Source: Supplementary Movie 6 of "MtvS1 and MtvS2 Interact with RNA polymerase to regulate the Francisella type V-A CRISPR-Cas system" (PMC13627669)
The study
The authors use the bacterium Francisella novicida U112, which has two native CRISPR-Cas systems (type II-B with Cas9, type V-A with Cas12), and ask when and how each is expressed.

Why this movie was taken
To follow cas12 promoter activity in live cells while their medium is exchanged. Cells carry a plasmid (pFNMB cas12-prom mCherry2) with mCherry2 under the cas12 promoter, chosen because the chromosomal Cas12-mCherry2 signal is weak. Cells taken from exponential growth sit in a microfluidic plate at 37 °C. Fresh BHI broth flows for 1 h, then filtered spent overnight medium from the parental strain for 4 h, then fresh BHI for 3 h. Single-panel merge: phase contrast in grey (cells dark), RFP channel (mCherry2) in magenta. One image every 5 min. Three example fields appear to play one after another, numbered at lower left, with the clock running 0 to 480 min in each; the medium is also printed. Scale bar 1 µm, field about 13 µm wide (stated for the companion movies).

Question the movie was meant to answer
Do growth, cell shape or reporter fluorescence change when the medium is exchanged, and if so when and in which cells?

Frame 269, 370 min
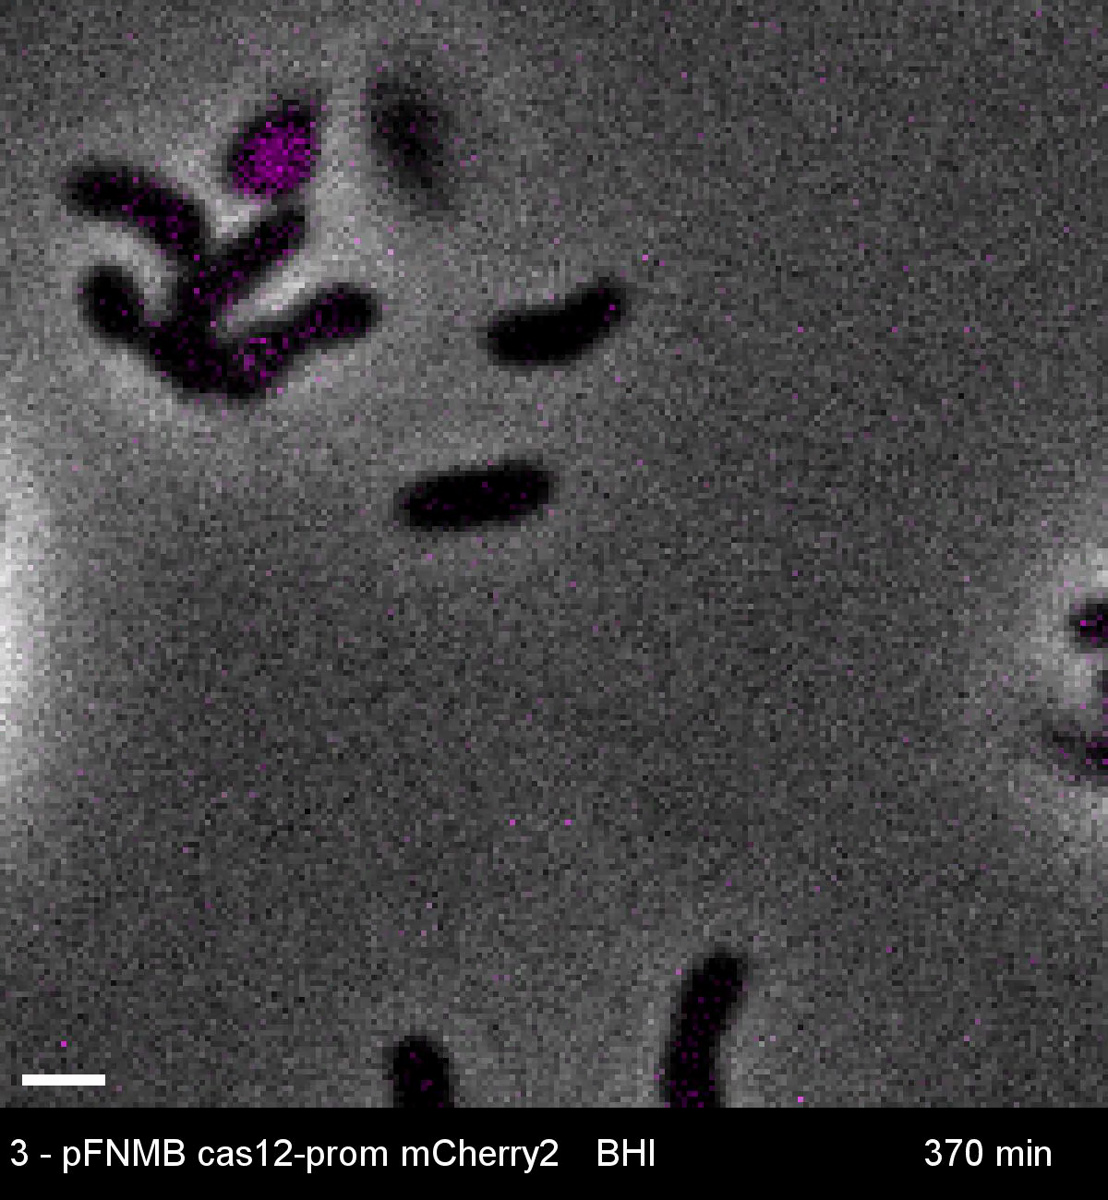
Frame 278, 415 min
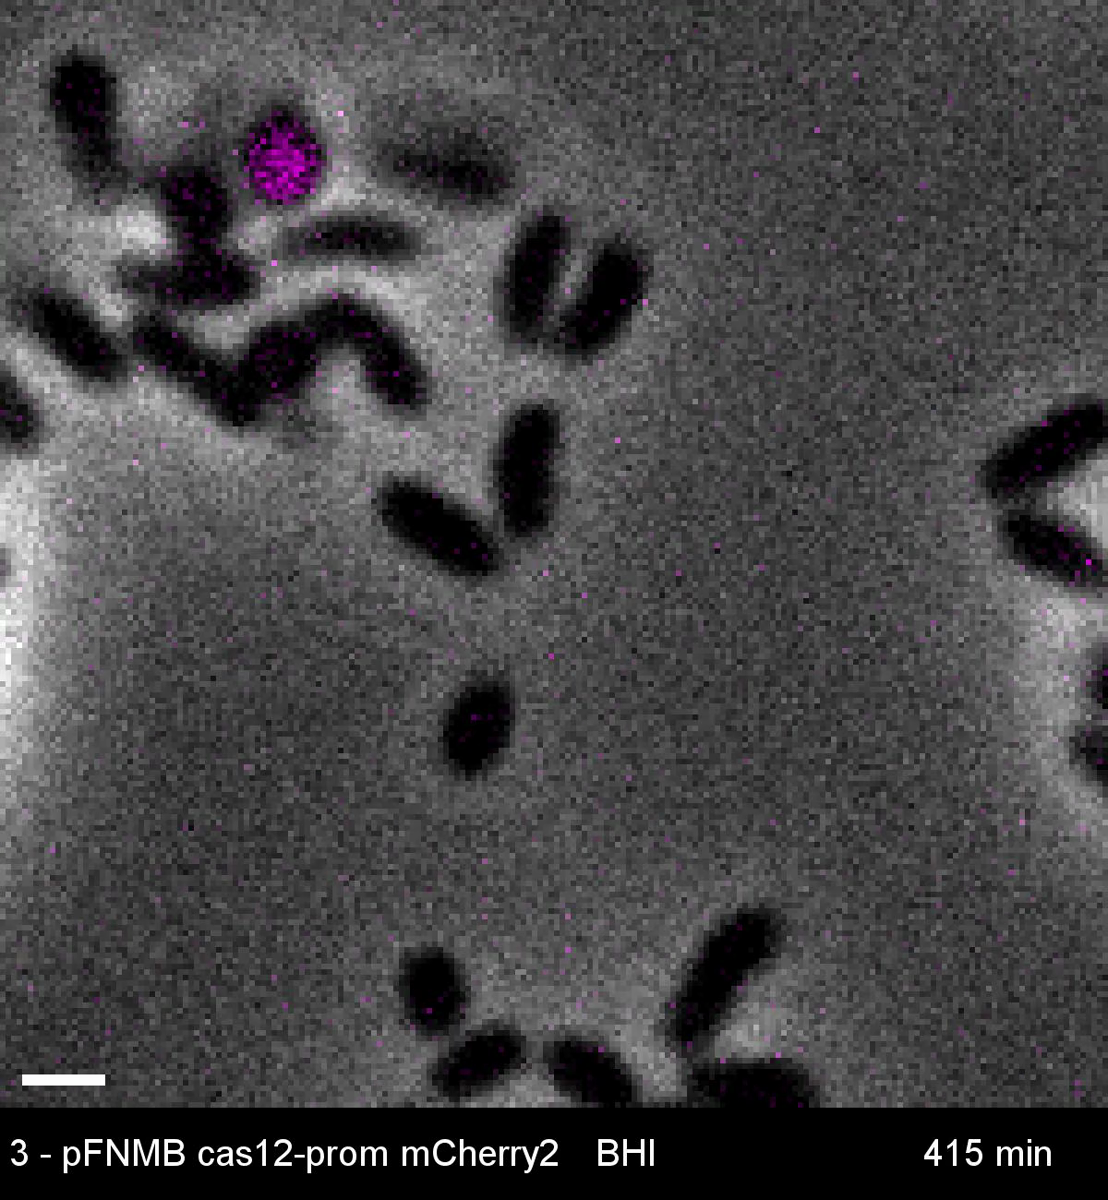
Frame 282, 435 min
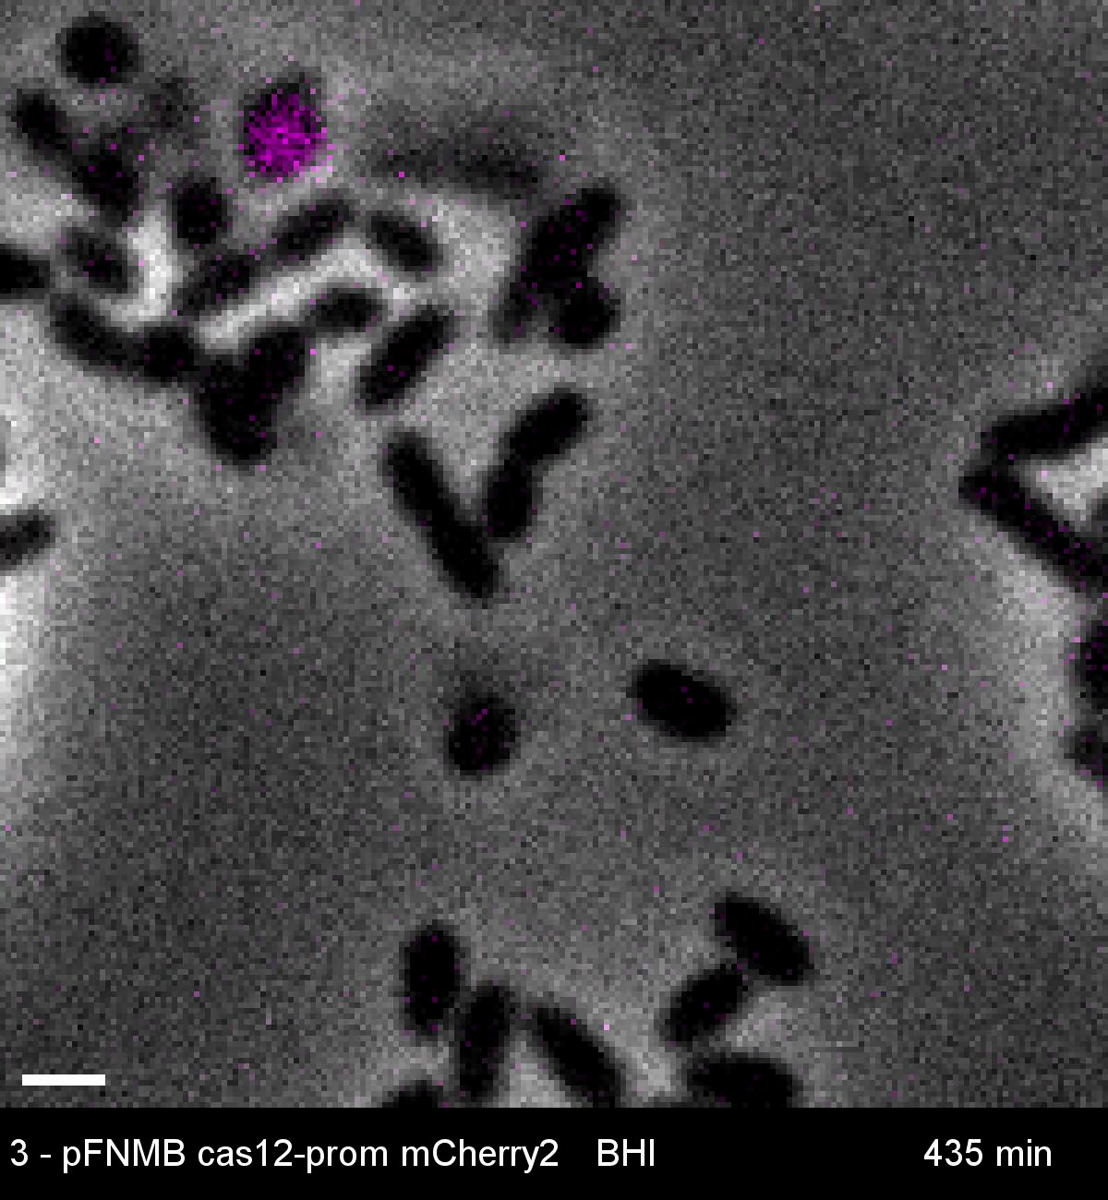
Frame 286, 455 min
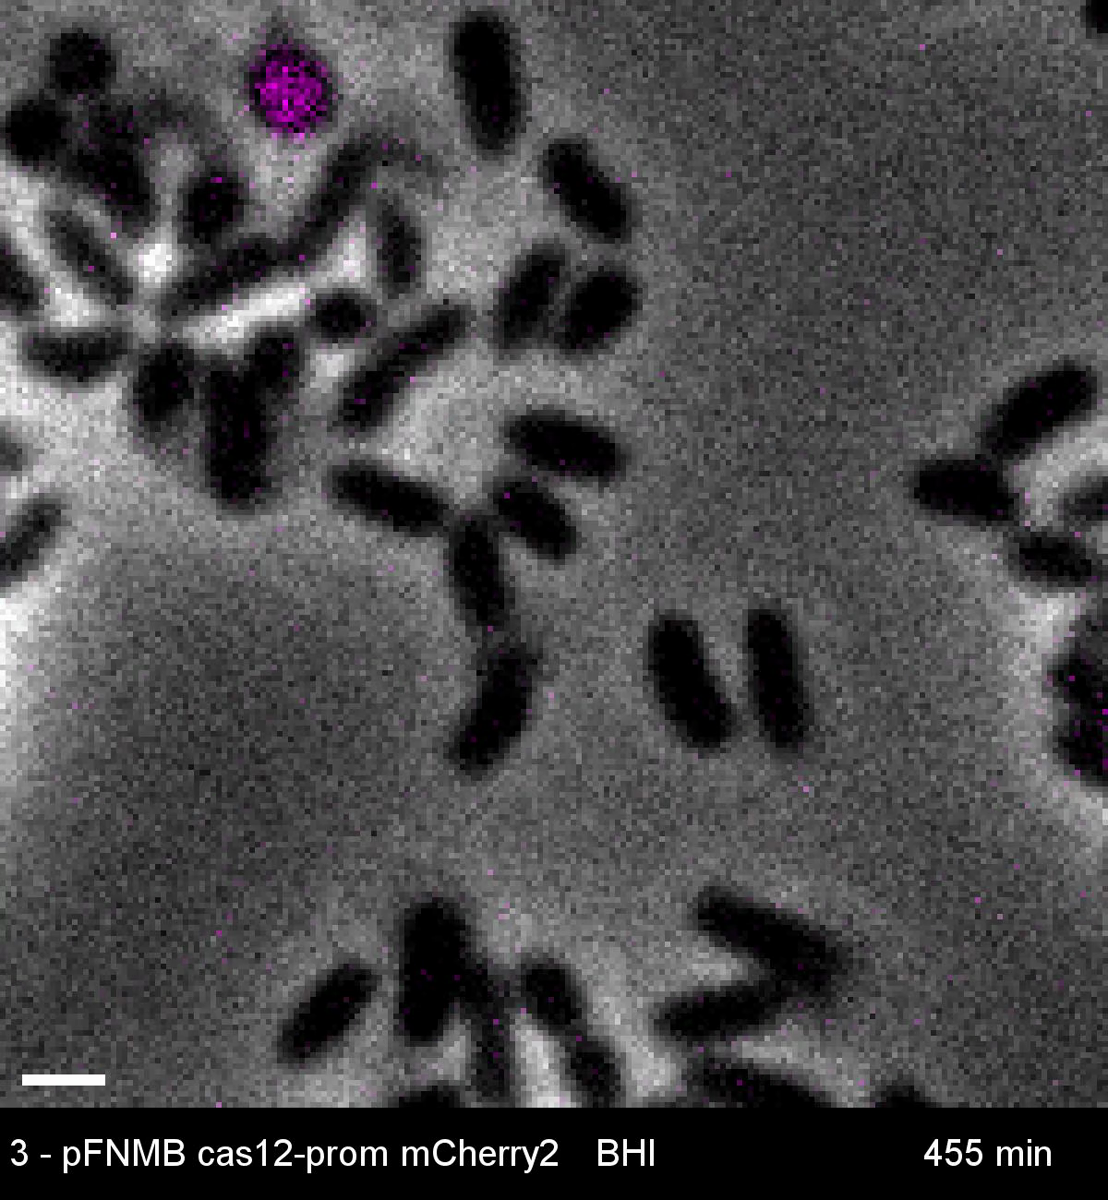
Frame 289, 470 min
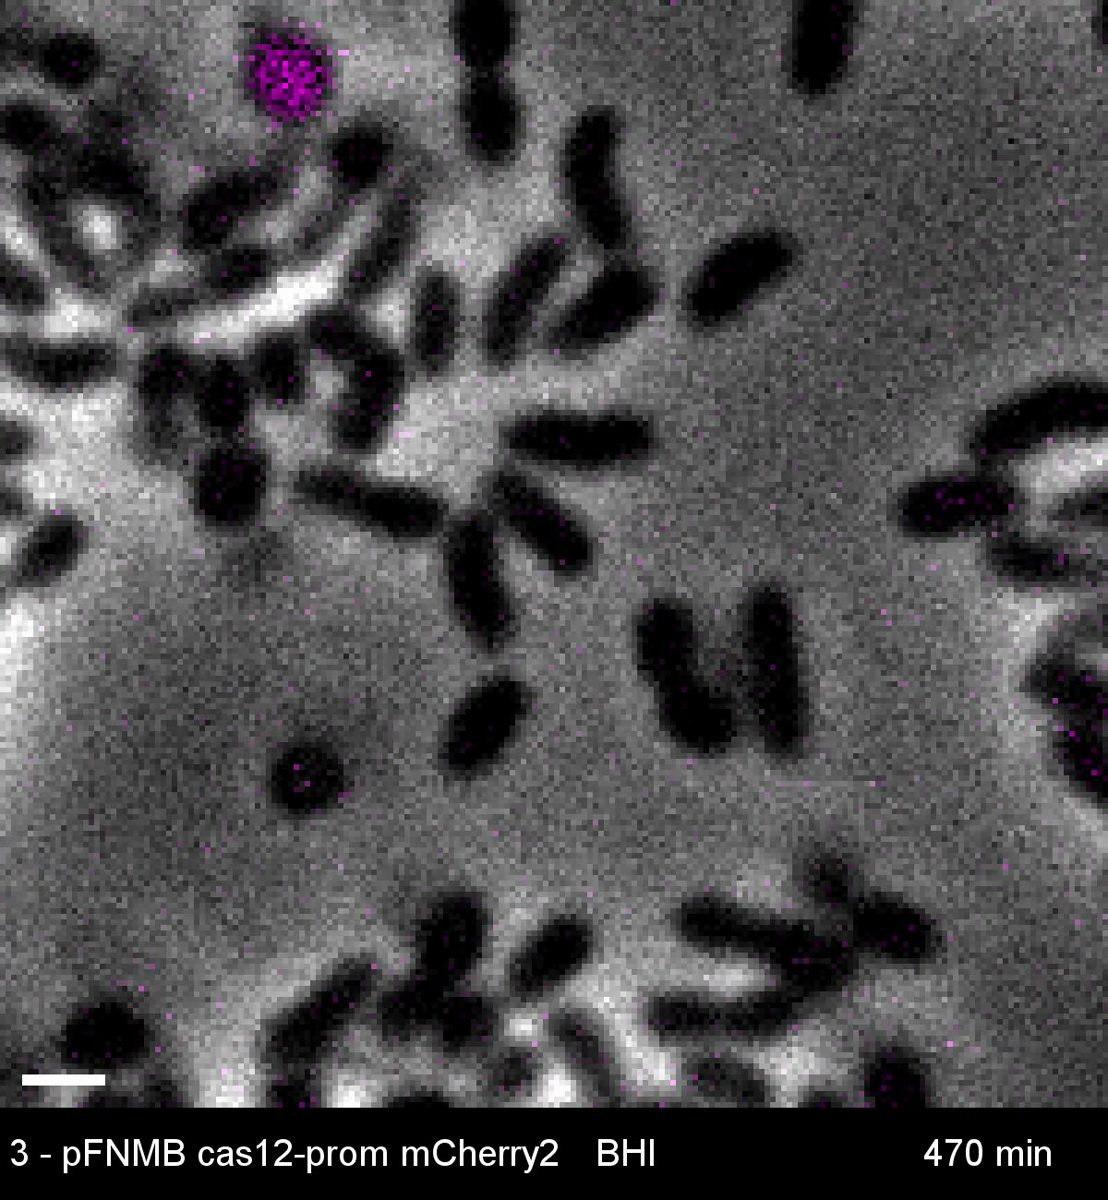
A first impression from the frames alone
One rounded cell keeps its cas12 reporter and does not visibly divide for 180 min after fresh BHI returns. Seen: sister lineages become rods within about 20-40 min, divide repeatedly and fade to near noise. This cell ends as a disc about 1 µm across with no clear loss of mCherry2. Other disc-like cells nearby at 435-480 min are dark, so a round or upright outline alone does not give strong signal. Inference: it may be a dormant or persister-like cell, a dead but intact cell, or a cell still expressing from the promoter. It also acts as an internal control: strong general bleaching, medium quenching or rapid mCherry2 degradation should have dimmed it too. It is a single cell.

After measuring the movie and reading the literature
One bacterium stays round and bright after refeeding
When fresh broth returned, about 9 of 10 founder bacteria in this movie divided and lost their red reporter, but one round cell showed no division for three hours and kept its reporter, which argues that bleaching or quenching common to all cells did not dim its neighbours.

Francisella novicida moved from fresh broth to spent overnight medium rounds up and switches on the cas12 promoter; fresh broth makes it grow again. The first reader noticed one cell in field 3 that seemed not to respond. It is real: 1 of about 10 founder cells in Movie 6. Viability, depth and the age of its protein cannot be tested in these files, so the cause stays open.

Frame by frame, the uppermost founder can be followed from 300 to 480 min. It stays about 1 µm across and no daughter is seen leaving. Its reporter core reads 91.8±3.5 before the change and 101.8±2.0 in the last 20 min, while neighbours in the same frames fall from 62.5 to 1.9. It is not saturated, and background drift is smooth. It is not wholly inert: a hazy dark point forms and vanishes more than once, and the signal dips briefly around 355 min. Failed outgrowth, tilt or an envelope bulge could each give this.

The repeat elsewhere is partial. In Movie 5, with chromosomal Cas12-mCherry2, 1 of 8 founders stays round and lit longer than its dividing sibling, but its share of lit pixels falls by about 57%. In the mtvS1 mutant movie 4 of about 10 founders do not visibly divide, without reporter signal, but only one is a fair match. That single cell suggests that failing to restart does not require reporter induction. With heat-treated medium one swollen cell enlarges without dividing.

The simplest explanation is that a cell that does not grow does not dilute a stable fluorescent protein. In Movie 6 it argues against strong bleaching, quenching or breakdown common to all cells. It does not show that dilution alone dims the neighbours: their area rises 1.65-fold while their mean falls about 6-fold, a mismatch that the display cut-off may or may not explain. Dead-but-intact and dormant cannot be separated, and 'persister' is unsupported. An upright cell shedding daughters is unlikely but not excluded.

The paper describes cocci becoming rods and losing signal; no exception was found in the passages read. In Supplementary Fig. 4 the cell is inside the 240 min panel but just outside the same window at 480 min, having drifted, and the kymograph line crosses other cells. Main Fig. 4 images could not be opened.

The phenomenon is established in E. coli: non-dividing cells keep GFP after refeeding, and regrowth is immediate, delayed or absent. What remains new is one Francisella example, useful as a caution when reading promoter shut-off from fading.

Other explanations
1. Continued cas12-promoter activity balancing loss (about 0.15). For: slow rise to 101.8. Against: not needed if the protein is stable. Test needed: photoconvertible reporter or transcript imaging; cannot be run here.
2. Dead but intact cell (compatible with the main explanation; about 0.4 within it). For: no growth for 180 min. Against: stays phase-dark, keeps fluorescence and changes outline, so no gross lysis; none of these proves life. Test needed: viability dye; cannot be run.
3. Living dormant or slow-to-wake cell (about 0.5 within it). For: small protrusions come and go; such cells are known in E. coli. Against: no regrowth seen and no drug test, so 'persister' is unsupported.
4. Upright cell growing out of plane and shedding daughters (about 0.08). For: hazy points come and go and a blurred rod appears nearby at 370 min. Against: growth without synthesis should dilute the signal; the rod is far longer than the point seen 5 min earlier and lies about 1 µm away. Shedding from an old inert body is not excluded. Test needed: z-stack; cannot be run.
5. Display, bleaching or splice artefact (<0.02). Neighbours in the same frames dim under the same scaling; no top saturation.
6. Envelope bulges or tubes as the hazy points: possible but unresolved; a tailed cell in Movie 5 field 1 divides normally, so a tail does not mark a non-divider.

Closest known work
Nearest: PMC2377270 (opened at passages): E. coli stationary cultures diluted into fresh medium split into a dividing subset that dilutes GFP and a non-dividing subset that keeps it, the latter reported not dead. Same principle and readout; differs in species, flow cytometry, long starvation and inducible GFP.
PMC8858994 (opened at passages): E. coli regrowth is immediate, delayed or absent; PdnaK-GFP concentration stays about constant in nongrowing cells. Same in single-cell imaging; differs in species and long stationary phase versus 4 h of spent medium.
PMC12153307 (opened at passages): amino-acid-starved F. novicida has a rounder cytoplasm, polar envelope bulges and tubes. Bears only on the hazy points.
PMC10877056 (opening of abstract only): F. tularensis LVS entering a viable-but-non-culturable state.
PMC6465370 (opening of abstract only): live microscopy of E. coli persister birth and resuscitation.
What is left as new: one F. novicida cell, after a short spent-medium arrest, shown by live imaging keeping a cas12-promoter reporter. I found no such case in print in five searches of PMC titles and abstracts.

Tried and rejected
- Top saturation: at most about 1% near-maximum pixels.
- Exposure or offset drift: background falls smoothly in all fields and cannot keep one cell bright.
- Integrated signal in a 45-px circle: it can include neighbouring cells, so core means are used.
- Dilution-only test of the neighbours: area up about 1.65-fold, mean down about 6-fold from 300 to 360 min. Taken at face value this is against dilution alone; the display black point makes it inconclusive.
- Another retained cell in Movie 6 fields 1-2: the brightest cell of the field 2 cluster is still faintly visible at 430 min but fades, so it is not a repeat.
- Automatic track of Movie 5's cell was off-centre until about 315 min; only values from 320 min are used, so there is no reliable pre-change baseline for it.
- Movie 7 as a clean repeat: rejected; 2 of 4 non-dividers are out of focus and 1 swells.

